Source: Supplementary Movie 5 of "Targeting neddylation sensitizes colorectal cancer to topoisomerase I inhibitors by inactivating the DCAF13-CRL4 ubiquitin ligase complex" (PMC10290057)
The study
The authors combine TOP1 inhibitors with drugs that block neddylation, ubiquitin activation or the proteasome in human colorectal cancer cells, and test how the cells handle TOP1-DNA crosslinks. TOP1 is a nuclear enzyme that relieves DNA torsional stress.

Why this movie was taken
It is one of eight single-molecule films of HaloTag-labelled TOP1 in live cells, each under a different treatment. Here the cells had 2 h of SN38 (a TOP1 inhibitor, the active form of irinotecan) with bortezomib (a proteasome inhibitor). The text says HCT116 cells; the movie list names both U2OS and HCT116, so HCT116 is most likely. Single panel; the yellow-green signal is TOP1-HaloTag, seen by single-molecule fluorescence microscopy under inclined laser illumination. The printed clock runs from 0.00 to 9.98 s over 500 frames, about 0.02 s apart. No scale bar is visible.

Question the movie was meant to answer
How many TOP1 molecules are seen, and how do they move, when SN38 is given together with a proteasome inhibitor?

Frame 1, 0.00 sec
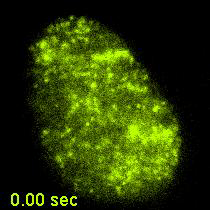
This is the nucleus of one human cancer cell, probably HCT116, filled with HaloTag-labelled TOP1; the cytoplasm carries almost no signal, as expected for a nuclear enzyme. TOP1 normally nicks one DNA strand, forms a brief covalent bond with its end, lets the helix unwind ahead of polymerases, then reseals the nick and leaves. SN38 slots into the nick and blocks resealing, so TOP1 stays trapped on DNA. In other work, cells clear part of this trapped TOP1 by ubiquitin-dependent proteasomal degradation; bortezomib should block that step, leaving more enzyme in place. The film probes this through mobility: over 20 ms a DNA-bound molecule stays a compact spot, while a freely diffusing one smears into haze.

Two hours into treatment, TOP1 is abundant and unevenly spread. Discrete puncta, plausibly chromatin-bound molecules, stand out from a diffuse background that probably mixes mobile and out-of-focus enzyme. Broader dense patches, including a band at one flank and a large area toward the opposite end, contain too many overlapping emitters to count; they could be nucleolar or transcription-rich chromatin, but no marker identifies them. One frame cannot show whether any spot is trapped: that depends on how long each persists in place.

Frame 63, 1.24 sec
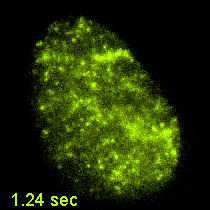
Most TOP1 that forms compact spots is being held in place: at least six in ten of the starting spots are still at the same position 1.24 s later, where chance overlap would give only a few per cent. A compact spot below the inner end of the flank band keeps its place throughout, as does another near the opposite nuclear edge. A freely diffusing enzyme would leave such a small area within tens of milliseconds, so chromatin binding is the likely reason, and SN38-trapped complexes are good candidates. Ordinary binding, or successive molecules visiting one site, could look similar.

A minority of sites turn over: a bright spot near the nuclear margin is gone by about 0.4 s, while another appears below the band at about 0.25 s and remains to 1.24 s. Losses may be unbinding, movement out of focus or bleaching. The band persists, but the large dense area dims along with the whole nucleus, probably largely through bleaching; one second is too short to infer degradation, which bortezomib should block anyway.

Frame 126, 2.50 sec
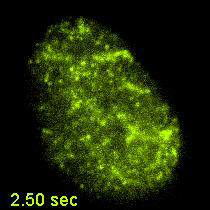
TOP1 remains mostly immobile: nearly six in ten spots seen at 1.24 s are in the same place at 2.50 s, and the larger TOP1-rich domains hold too. The spot just below the inner end of the flank band is still there at 2.50 s, more than two seconds after it arrived and at nearly constant brightness, as expected of one molecule held on chromatin, possibly trapped by SN38. New long stays also begin: one deep to the band at about 1.56 s and another near it at about 2.26 s both remain at 2.50 s.

Other sites empty. A brighter spot deeper in the nucleus loses most of its signal in a single step near 1.36 s, and one at the opposite margin fades by about 1.66 s; a single step fits one molecule leaving or its dye bleaching. Two spots near the flank are clear at 2.28 s but nearly gone by 2.50 s, suggesting brief binding, although bleaching or loss of focus would look the same.

The haze in the large dense area thins further, leaving an inner patch and a compact cluster at the nuclear edge, probably as the mobile and out-of-focus pool bleaches. The TOP1-poor hollow beside the flank band also persists; it could be a nucleolus, since camptothecins displace TOP1 from nucleoli in other work, but it is unmarked here.

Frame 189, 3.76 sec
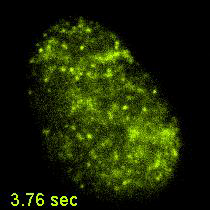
TOP1 keeps loading onto new sites two hours into treatment, and several of these bindings last. A spot appears in the TOP1-poor hollow beside the flank band by 3.12 s and is still there at 3.76 s, as is another at the nuclear margin beyond it. By 3.34 s a short spur has formed at the band's outer end, and a spot on the flank margin farther down; both persist. Each new spot switches on abruptly and then holds a steady brightness, which fits one molecule binding chromatin and staying, possibly SN38-trapped, though recovery of a dark dye on already bound TOP1 remains possible.

About half the older spots hold position through the interval. The spot nearest the band's inner end survives to 3.56 s but is gone by 3.76 s, ending a stay of about 3.4 s in one step, while two neighbours stay put. That loss cannot distinguish release from bleaching. A shorter TOP1-rich streak farther along the flank dims only slightly faster than the nucleus as a whole and is still visible at 3.76 s, so it too lasts as a domain. The spot in the hollow shows that TOP1 is not wholly excluded there, unless it lies above or below a nucleolus.

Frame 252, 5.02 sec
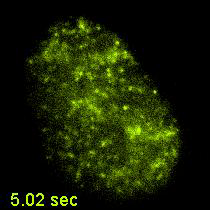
Much of the chromatin-bound TOP1 now has stays measured in seconds, while a smaller set of sites turns over in a few tenths. A site near the opposite nuclear edge has carried TOP1 since the first frame, some five seconds. The molecule on the flank margin, present since about 3.2 s, still holds at 5.02 s, a dwell of roughly 1.8 s, and an interior spot between the flank and the large dense area has held for about 2 s. That spot looks doubled at 4.80 s and single again at 5.02 s, probably a second TOP1 passing or binding briefly beside it. The spots in the TOP1-poor hollow and at the band's outer end also remain. These are good candidates for SN38-trapped complexes, though a site could be refilled by successive molecules.

Elsewhere, two spots on the opposite side vanish by about 3.96 s, one deep to the band is gone by 4.60 s, and a new one beside the band lasts from about 4.2 s to the end. The inner arm of the flank band looks patchier, but it dims no faster than the nucleus as a whole, which fits bleaching; the middle of the band becomes more prominent against the nucleus. The inner patch of the dense area stays TOP1-rich as its surrounding haze thins.

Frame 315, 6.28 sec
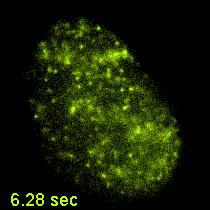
TOP1 stays now run to several seconds at some sites, far too long for free diffusion and consistent with SN38 holding enzyme on DNA. The flank-margin molecule is last seen at about 5.68 s, ending a stay of about 2.5 s in one step through release, bleaching or defocus. The interior spot between the flank and the large dense area still holds at 6.28 s, 3.3 s in place, and so does the one in the TOP1-poor hollow. Around six in ten of the spots seen at 5.02 s are unchanged at 6.28 s.

New binding continues: a spot appears on the opposite nuclear margin by 5.44 s, and two neighbouring spots inside that side are distinct by 5.86 s; all three remain at 6.28 s. An interior patch gains a bright focus in one step at about 5.6 s, no brighter than other single spots, so probably one more TOP1 binding where some already lay. By contrast, a cluster below the flank band at 5.86 s has largely gone by 6.08 s.

The outer part of the flank band gains a few per cent by about 6 s while the nucleus as a whole dims. Bleaching cannot do that, so TOP1 is probably still binding there, although a small focus shift could contribute. Meanwhile the inner dense patch dims and the haze thins.

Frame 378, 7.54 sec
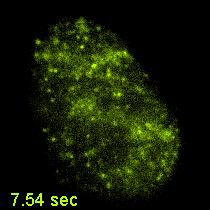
TOP1 keeps binding new chromatin sites while older dwells of three seconds or more end one by one. The interior spot between the flank and the large dense area drops out in one step at about 6.65 s after some 3.7 s, and the outermost molecule of the spur beyond the flank band goes at about 6.3 s after 3 s. Their steady brightness until the drop fits a single held molecule better than repeated refilling; the drop itself could be release or bleaching.

A spot at the inner end of the flank band, present by 6.70 s, still holds at 7.54 s and looks elongated at steady brightness, perhaps because other TOP1 lies close beside it. A site deep to the band, also filled by 6.70 s, persists, and a second TOP1 settles next to it at about 7.4 s. The vertical pair of spots below the band holds throughout, as does the spot beyond the band toward the near nuclear pole, now about 4.5 s in place, fitting SN38-trapped TOP1.

Other stays are shorter: a spot near that pole appears by 6.48 s and is gone by about 7.1 s. The two neighbours on the opposite side drop to one at 6.48 s, then are paired again at 7.54 s, which rebinding or dye blinking could explain. The bright focus in the interior patch disappears in one step at about 7.1 s after roughly 1.5 s, so one bound TOP1 probably left or bleached; the patch around it remains.

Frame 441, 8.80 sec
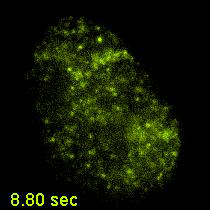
About half of the TOP1 spots keep their places through this interval while others end or begin, so SN38 with bortezomib holds much of the visible enzyme still without halting all exchange. The molecule at the inner end of the flank band drops out at about 8.5 s, ending a stay of about 1.9 s. Of the vertical pair below the band, the lower spot is lost in one step at about 8.0 s after being bright for nearly five seconds, while the upper one remains at 8.80 s. The spot beyond the band toward the near pole also lasts to 8.80 s, nearly six seconds in place and not clearly dimmer. Close to it, a new site fills in one step at about 8.3 s and stays the brightest compact spot, perhaps two or more TOP1 molecules.

The doubled site deep to the band resolves into two separately held molecules: one fades between about 8.1 and 8.5 s, and its neighbour stays to 8.80 s. Small shifts of each could be local chromatin motion.

The interior patch thins by 7.96 s, while a string of spots forms between it and the band by 8.60-8.80 s. TOP1 is probably binding afresh there; bulk movement of the patch is not seen. The flank band remains continuous and dims less than the rest of the nucleus, so TOP1 there is either held longer or replenished.

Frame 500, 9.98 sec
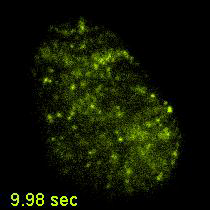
TOP1 ends the ten-second film still largely held on chromatin, with stays from a few tenths of a second to the whole film. About a quarter of the sites occupied at the start have carried TOP1 without a clear gap to the end, though some of these may hold several molecules in turn. A site at the inner border of the large dense area fills by 9.00 s and holds to 9.98 s. One near the opposite nuclear edge, filled since the first frame, gains a neighbour after about 9.7 s and looks doubled at the end. A flank-margin site fills by about 9.3 s and brightens as neighbours appear, suggesting more than one TOP1 there. By contrast, an interior spot at 9.58 s is absent from that position 0.2 s before and after.

The bright spot near the pole and the older one beside it both disappear close to 9.45 s, after about 1.2 s and 6.4 s; their losses could be release or bleaching. The band persists while the nucleus as a whole has dimmed to well under half its starting signal in a smooth decline, as bleaching would produce. The long stays fit SN38 trapping, but attributing any excess to bortezomib needs the films of the other treatments.

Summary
TOP1 nicks DNA, relieves torsional stress, reseals the nick and leaves. SN38 blocks resealing and holds TOP1 on DNA, and bortezomib should limit proteasomal removal of the trapped enzyme. At 0.00 s, two hours into treatment, TOP1 filled the nucleus as spots, dense domains and haze. Through the film most compact spots stayed put: in each 1.25 s interval 50-62% were still at the same position, where chance would give 1-4%. Single sites held steady brightness for seconds and then emptied in one step: the flank margin from 3.2 to 5.7 s, an interior site from 3.0 to 6.6 s, one in the TOP1-poor hollow from 3.0 to 9.4 s. About a quarter of the starting sites stayed occupied to 9.98 s. A minority lasted a few tenths of a second, and new sites kept filling, often in one step. The flank band persisted and dimmed less than the rest. Total signal fell by about 60% in a smooth decline, probably mainly bleaching rather than TOP1 loss.

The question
Largely answered for movement, only roughly for number. About 110 spots were resolvable in 0.1 s averages at the start and about 75 at the end; the figure depends on threshold, overlap hides others, and labelled spots are not a count of all TOP1. Most resolved spots were near-stationary, with a smaller brief population; fast diffusers blur into haze and were not tracked. In the vehicle film only about one spot in ten was still in place after 1.25 s, while the SN38-only film showed immobility much like this one. SN38 therefore probably accounts for the holding, and bortezomib made no obvious difference to movement. That matches earlier work in U2OS cells, where camptothecin for 2 h immobilised most TOP1 and cut its number by 45%, and bortezomib prevented the loss [PMC8373905]. Spots were denser here than with SN38 alone, as that predicts, but one cell per treatment with unknown expression and labelling cannot test it.

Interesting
1. Some sites carry TOP1 for the whole ten seconds, including a cluster at the near pole, a spot near the opposite end and one at the side edge. They could be stable trapped complexes or hotspots of torsional stress refilled by new molecules. I am confident of the occupancy, not its cause. Sparse two-dye labelling would separate refilling from one long stay; a transcription inhibitor would test the torsion idea.

2. New spots keep appearing, then stay for seconds. A free TOP1 pool may still be binding and being trapped after two hours, since camptothecin-type trapping is reversible. Moderate confidence; dye recovering from a dark state or axial drift into focus could look the same. Chemically fixed cells under the same laser would show how much is dye behaviour.

3. The flank band outlasts the haze: its middle rises from about 1.8 to 2.5 times the nuclear average. TOP1 there may be bound longer or replenished from a mobile pool, or haze may simply bleach faster. Moderate confidence in the enrichment. Photobleaching recovery alongside nucleolar, active-polymerase and heterochromatin markers would test this.

